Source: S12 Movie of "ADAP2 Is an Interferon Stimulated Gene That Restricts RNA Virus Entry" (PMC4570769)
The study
The authors examine the human protein ADAP2, which has an Arf6 GTPase-activating (GAP) domain and two lipid-binding PH domains. Arf6 is a small GTPase that influences the actin cytoskeleton, endocytosis and endosomal trafficking. They express tagged ADAP2 in cultured human cells, follow where it goes, and test its effect on virus infection.

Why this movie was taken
It belongs to a set of three comparing wild-type ADAP2, ADAP2 lacking the whole Arf GAP domain, and a point mutant. This one shows living U2OS cells transfected with the point mutant R53Q, made to abolish Arf6 GAP activity. Green is GFP fused to mutant ADAP2, so it reports where that protein is. There is one fluorescence panel, with no second marker. Imaging began about 48 h after transfection on an inverted microscope at 37°C, one frame every 10 min; 18 frames span just under 3 h if none are omitted. No clock or scale bar is given.

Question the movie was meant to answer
Where in the cell is GAP-inactive ADAP2 found, and how does its distribution behave over time?

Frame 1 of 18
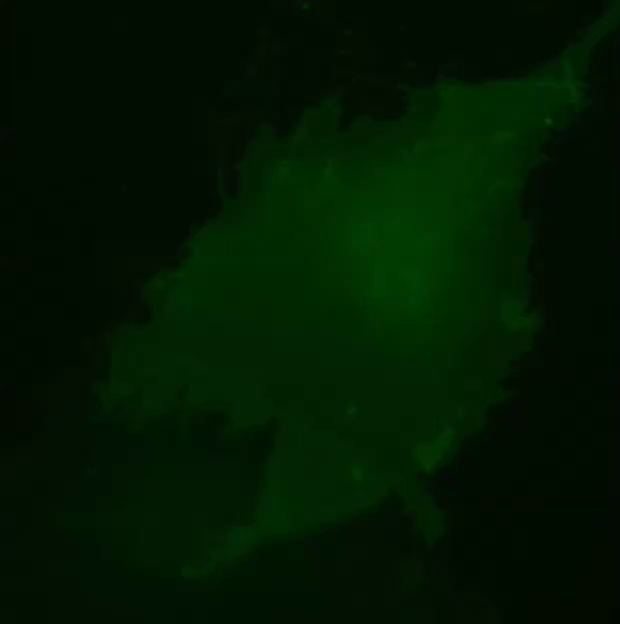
ADAP2 links membrane lipids to Arf6 control: in other work its PH domains bind phosphoinositides such as PI(3,4,5)P3, and it moves from the cytosol to the plasma membrane on stimulation (PMC12347555). There its GAP domain speeds GTP hydrolysis by Arf6, damping Arf6-driven actin remodelling and membrane recycling. R53 is probably the catalytic arginine that completes the active site, so R53Q should cripple hydrolysis while leaving the lipid-binding domains, and perhaps the fold of the GAP domain, intact. The movie therefore asks whether ADAP2 needs its catalytic activity to reach membranes and vesicles, or only its other domains.

At the start, one well-spread U2OS cell carries the mutant throughout its body, at modest levels. The signal is mostly smooth, as expected for a large cytosolic pool, though image compression could hide fine structure here. It is strongest over the cell centre, where the cell is probably thickest around the nucleus, so this need not mean local enrichment. Patches along the ragged margin are brighter, most clearly at the base of a small process on the lower flank; they could be membrane-bound protein or folded, ruffled edge. A few small puncta stand out near the periphery; without a second marker they cannot be called endosomes. No large ADAP2-lined vesicles are evident. A dim, defocused glow in the notch beside the cell, with no cell edge around it, probably comes from another expressing cell above the focal plane.

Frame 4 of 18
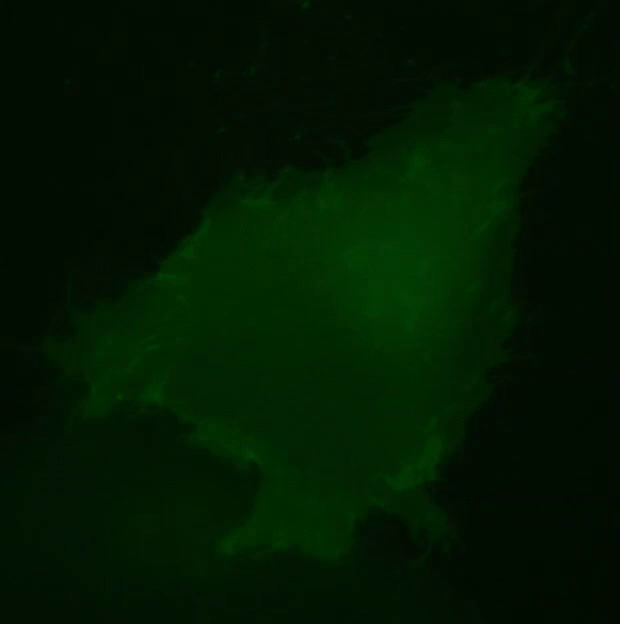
The cell is remodelling its edge, and the mutant now stands out more clearly at that edge. Over about 30 min, the cell withdraws the long process at its narrow end, mostly in the middle of the interval, leaving faint threads that are probably retraction fibres. It also pulls in the ragged lobes along one flank and shortens the tail beneath it into a blunt lobe. At the opposite end, a lamella steadily pushes outward, so protrusion and retraction run side by side, probably through actin assembly and actomyosin contraction.

Brighter patches and fine streaks of ADAP2 R53Q appear in this lamella and along the neighbouring concave margin. PH-domain binding to plasma-membrane phosphoinositides could place it there without GAP activity, but ruffles also stack membrane and cytosol, and part of the gain in fine streaks may be because the first frames are more heavily compressed. The bright patch at the base of the small lower-flank process is different: it changes shape but stays there throughout the 30 min. The smooth internal pool persists, the earlier puncta do not, and no large ADAP2-lined vesicles have formed. One cell cannot show whether the mutant drives this motility.

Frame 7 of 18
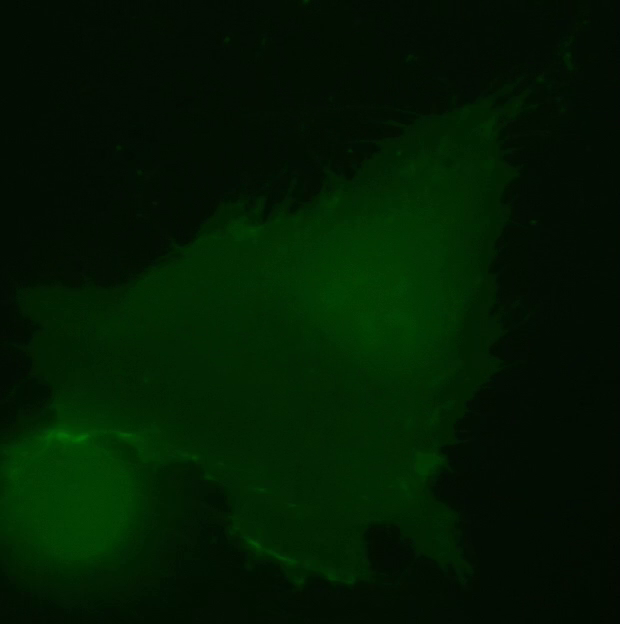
The cell is now shifting bodily. The lamella and the lobes beneath it advance, the opposite flank and narrow end pull back leaving fine retraction fibres, and the cell centre follows, as expected if actin-driven protrusion in front is coupled to contraction behind.

ADAP2 R53Q marks the margin in two ways. At the advancing edge it forms short-lived lines: the lamella's earlier streaks fade as it flattens; one line crosses the concave edge, is gone 10 min later, and sharper lines then form there and on the lower lobe. Such turnover suggests transient ruffles or folds. On the lower flank, by contrast, the patch at the base of the small process is still present after an hour, so some marginal enrichment is longer-lived. PH-domain recruitment may add to either signal, but stacked or thicker membrane regions could also explain both.

A rounded, evenly fluorescent cell abruptly appears against this margin in the last 10 min. No spread cell lay there before, only the defocused glow, which slowly brightened, shifted sideways and vanished from the notch as the sphere came into view. The cell was therefore probably already loosely held above the substrate, then moved or settled into focus; whether it is mitotic, dying or merely detached is unclear. The brightest line lies at this border, where overlapping edges may contribute. Still no large ADAP2-lined vesicles.

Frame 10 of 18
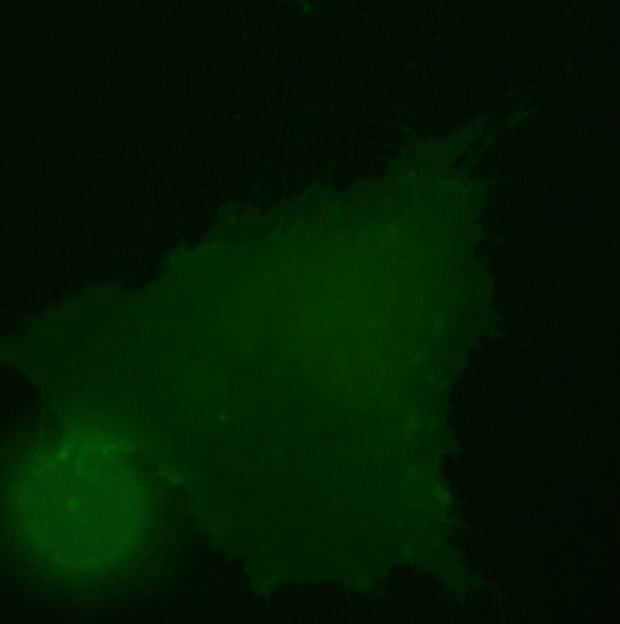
The cell keeps crawling, and ADAP2 R53Q concentrates only briefly along the free edge beside the neighbour. The lamella extends past the rounded neighbour, the lower lobes broaden and partly fill the notch between them, and the opposite flank draws in. The narrow end pulls back most clearly in the last 10 min, fraying into retraction fibres as the cell centre moves forward.

Along the free margin, the bright lines break into short segments and are nearly gone within 20 min, while the smooth internal pool persists. This fits transient ruffles there. The longer-lived patch on the lower flank shrinks and breaks into spots as that flank changes shape, but some enrichment remains, so not all marginal signal turns over this fast. At the contact, bright structures persist but change shape in every frame, ending as curls over the rounded cell. The lamella is probably ruffling against or over it, though which cell owns these folds is unclear.

The neighbour stays round without visible division or spreading, so its state is unresolved. One small punctum in the migrating cell, visible in the last two frames, could be a vesicle; no large ADAP2-lined vesicles form.

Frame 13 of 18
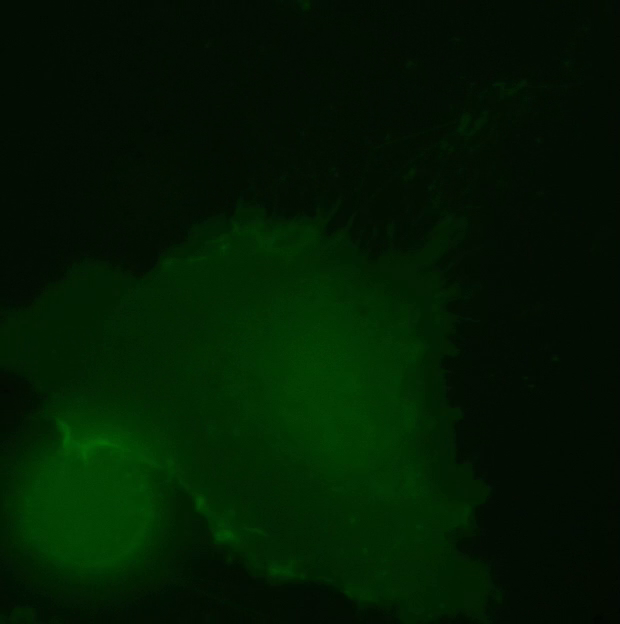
The cell has released its rear. The narrow end lets go mostly within the first 10 min, leaving ADAP2 R53Q-containing threads and fragments on the substrate, probably where adhesions held membrane as actomyosin contraction pulled the body away. The rear margin then keeps retracting into spiky fibres. The cell centre moves forward and looks slightly brighter, probably because the shortened cell thickens there. A lower lobe meanwhile extends away from the neighbour.

Bright mutant-containing lines return along the concave margin, shifting position between frames, and by the end others lie along the retracting flank. Their presence on both margins fits folded membrane at least as well as recruitment specific to the leading edge. The line at the contact now runs almost continuously into this margin, so those folds probably belong to the migrating cell.

The punctum drifts slightly toward the cell centre over another 20 min, dims, then disappears or leaves focus. Inward movement would suit a vesicle, but a marker is needed. The neighbour remains round, and no large ADAP2-lined vesicles form.

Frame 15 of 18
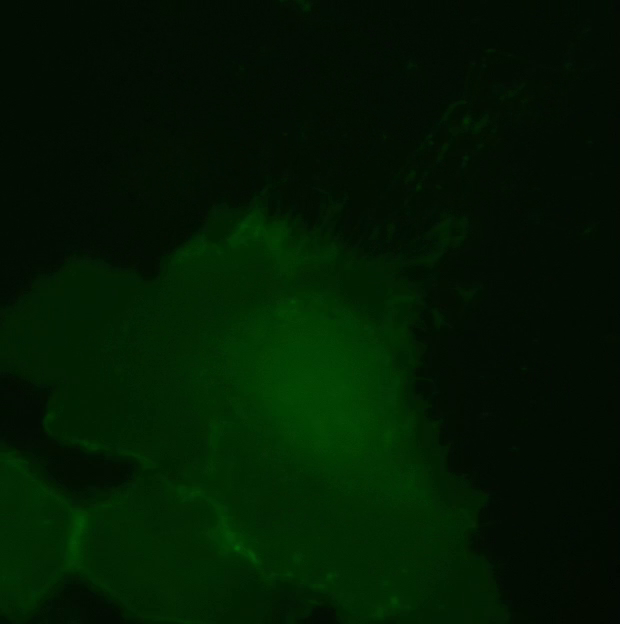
The rounded neighbour has divided, so it was mitotic; with no spread cell seen here beforehand, it had probably rounded up and loosened before it came into focus, though where it rounded up is not shown. Within 10 min, two lobes replace the single sphere, as expected when an actomyosin ring pinches the cell in two; 10 min later both daughters have flattened, re-adhering quickly. Each inherits ADAP2 R53Q, and they look dimmer probably because they are thinner. A bright band separates them: two apposed membranes seen edge-on would produce this, with or without PH-domain recruitment. Whether a midbody bridge still links them is not visible.

As the sphere disappears, the migrating cell's curls over it vanish, and a brighter line forms where the spreading daughter meets its margin, again fitting stacked membranes or ruffles. Its rear flank retracts further, leaving mutant-containing fragments, while its centre becomes more compact and brighter. The mutant's line on the flank nearest the released rear broadens into a bright band behind the spiky edge, where retracting membrane probably bunches up. A few small puncta appear beside the centre and along the lower margin, possibly vesicles, but no large ADAP2-lined vesicles form.

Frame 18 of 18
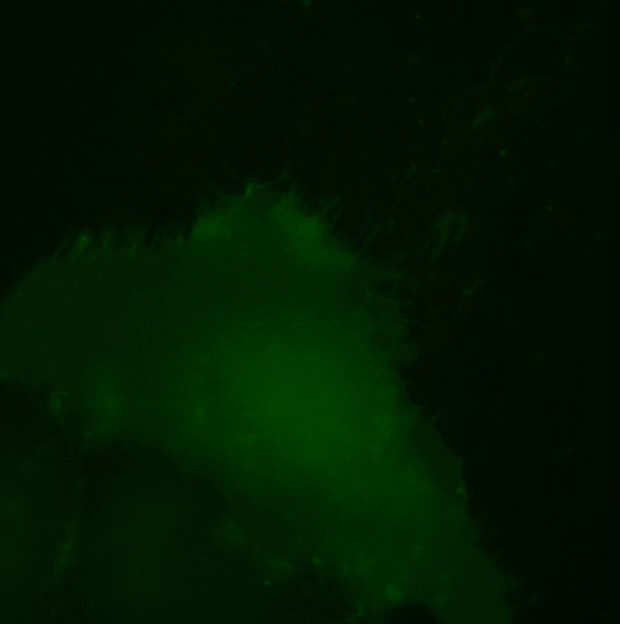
The daughters spread on after division, while the migrating cell gives up its folded margin beside them. Within 10 min, the gap between the cells shrinks and the continuous line of ADAP2 R53Q breaks into patches. The band between the daughters then thins and fades as they flatten, fitting two tall apposed membranes getting shorter, though softer focus may add to this.

Rounded puncta appear near where the margin was folded; within 10 min they lie farther into the cell, if they are the same ones, and then are lost, while another at the lower margin persists throughout. They could be macropinosomes or endosomes formed from collapsing ruffles, but without a second marker this is a guess. On the far side, the lamella advances in the last 10 min, fills its notch and becomes fringed with short spikes, more likely filopodia than retraction fibres because the edge moved outward. The band of mutant on the neighbouring flank stays bright throughout, so it outlasts the lines.

Over the whole movie, the mutant stays mostly diffuse, with transient marginal lines, a few longer-lived marginal patches and few puncta; no large ADAP2-lined vesicles form. Wild-type cells in the companion movies carry clear ring-shaped or clustered vesicles, but the cell lacking the whole GAP domain also holds large bright bodies. Lost GAP activity alone therefore does not readily explain the mutant's diffuse pattern, and more cells are needed.

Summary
ADAP2 links membrane phosphoinositides, through its PH domains, to Arf6, which its GAP domain switches off. R53Q is designed to remove that activity while leaving lipid binding possible. From 0 to 170 min, the mutant remains mainly a smooth pool throughout a crawling U2OS cell. The cell withdraws its narrow process by 30 min and extends a lamella at the opposite end. It then releases its rear mostly between 90 and 100 min, leaving ADAP2-containing fibres and fragments, while its centre moves forward and later brightens, probably by thickening. Mutant-containing lines appear at the margin by 40 min, are strong at 60 min, largely fade along the free edge by 90 min and return from 100 min, fitting transient ruffles or folds. Other marginal patches last longer: one on the lower flank from the start to at least 70 min, and a band on the upper flank from about 130 to 170 min. A neighbour seen rounded by 60 min, after only a defocused glow, divides between 120 and 140 min; its daughters flatten rapidly, and by 170 min the band between them has nearly faded. Small puncta come and go, with a few more late in the movie, but no large ADAP2-lined vesicles form.

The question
The movie answers partly. GAP-inactive ADAP2 is predominantly diffuse, with both brief and longer-lived enrichment at cell margins and few puncta. Frames 1, 10 and 18 show the persistent smooth pool, although compression could hide fine structure in the first frames; frames 7 and 15 show the marginal lines best. Punctum lifetimes range from about 10 min to at least 30 min, but focus changes and 10-min sampling limit this estimate. Without membrane, cytosol or endosome markers, the movie cannot separate PH-domain recruitment from folded or thicker cell regions, or identify the puncta. In the companion movies, wild-type cells carry many ring-shaped or clustered vesicles, so the mutant cell looks clearly different. Yet the cell expressing ADAP2 without its GAP domain also contains large bright bodies throughout, so loss of GAP activity alone does not readily explain the diffuse pattern. An intact but inactive GAP domain might hold the mutant elsewhere, the deletion's bodies might be aggregates, or expression may differ. Deciding needs more cells at matched expression, with vesicle markers.

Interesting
1. A cell carrying the mutant divides and respreads. Arf6 binds FIP3 and has been proposed to help anchor endosomal vesicles in the midbody before abscission (PMC3310825), so disturbed Arf6 cycling might delay abscission. Division into two lobes is clear; the entry into mitosis and final separation are not. Time mitosis and abscission with midbody and tubulin markers, comparing wild type, R53Q and GFP alone.

2. Puncta appear near where the margin had been folded, around 150–160 min, and seem to move inward. They could be macropinosomes from collapsing ruffles, still formed without ADAP2's GAP activity. Confidence is low. Add fluorescent dextran and a Rab5 marker, image every few seconds, and normalise ADAP2 to a membrane dye and cytosolic mCherry.

3. The retracting rear leaves ADAP2-containing fragments, some remaining to 170 min. They could be retraction fibres, adhesion-held membrane or migrasomes, which form by local swelling of retraction fibres (PMC9950420). Shedding is clear, identity uncertain. Label tetraspanin-4 and paxillin, and compare trails with GFP-only cells to test whether impaired Arf6 control alters detachment.

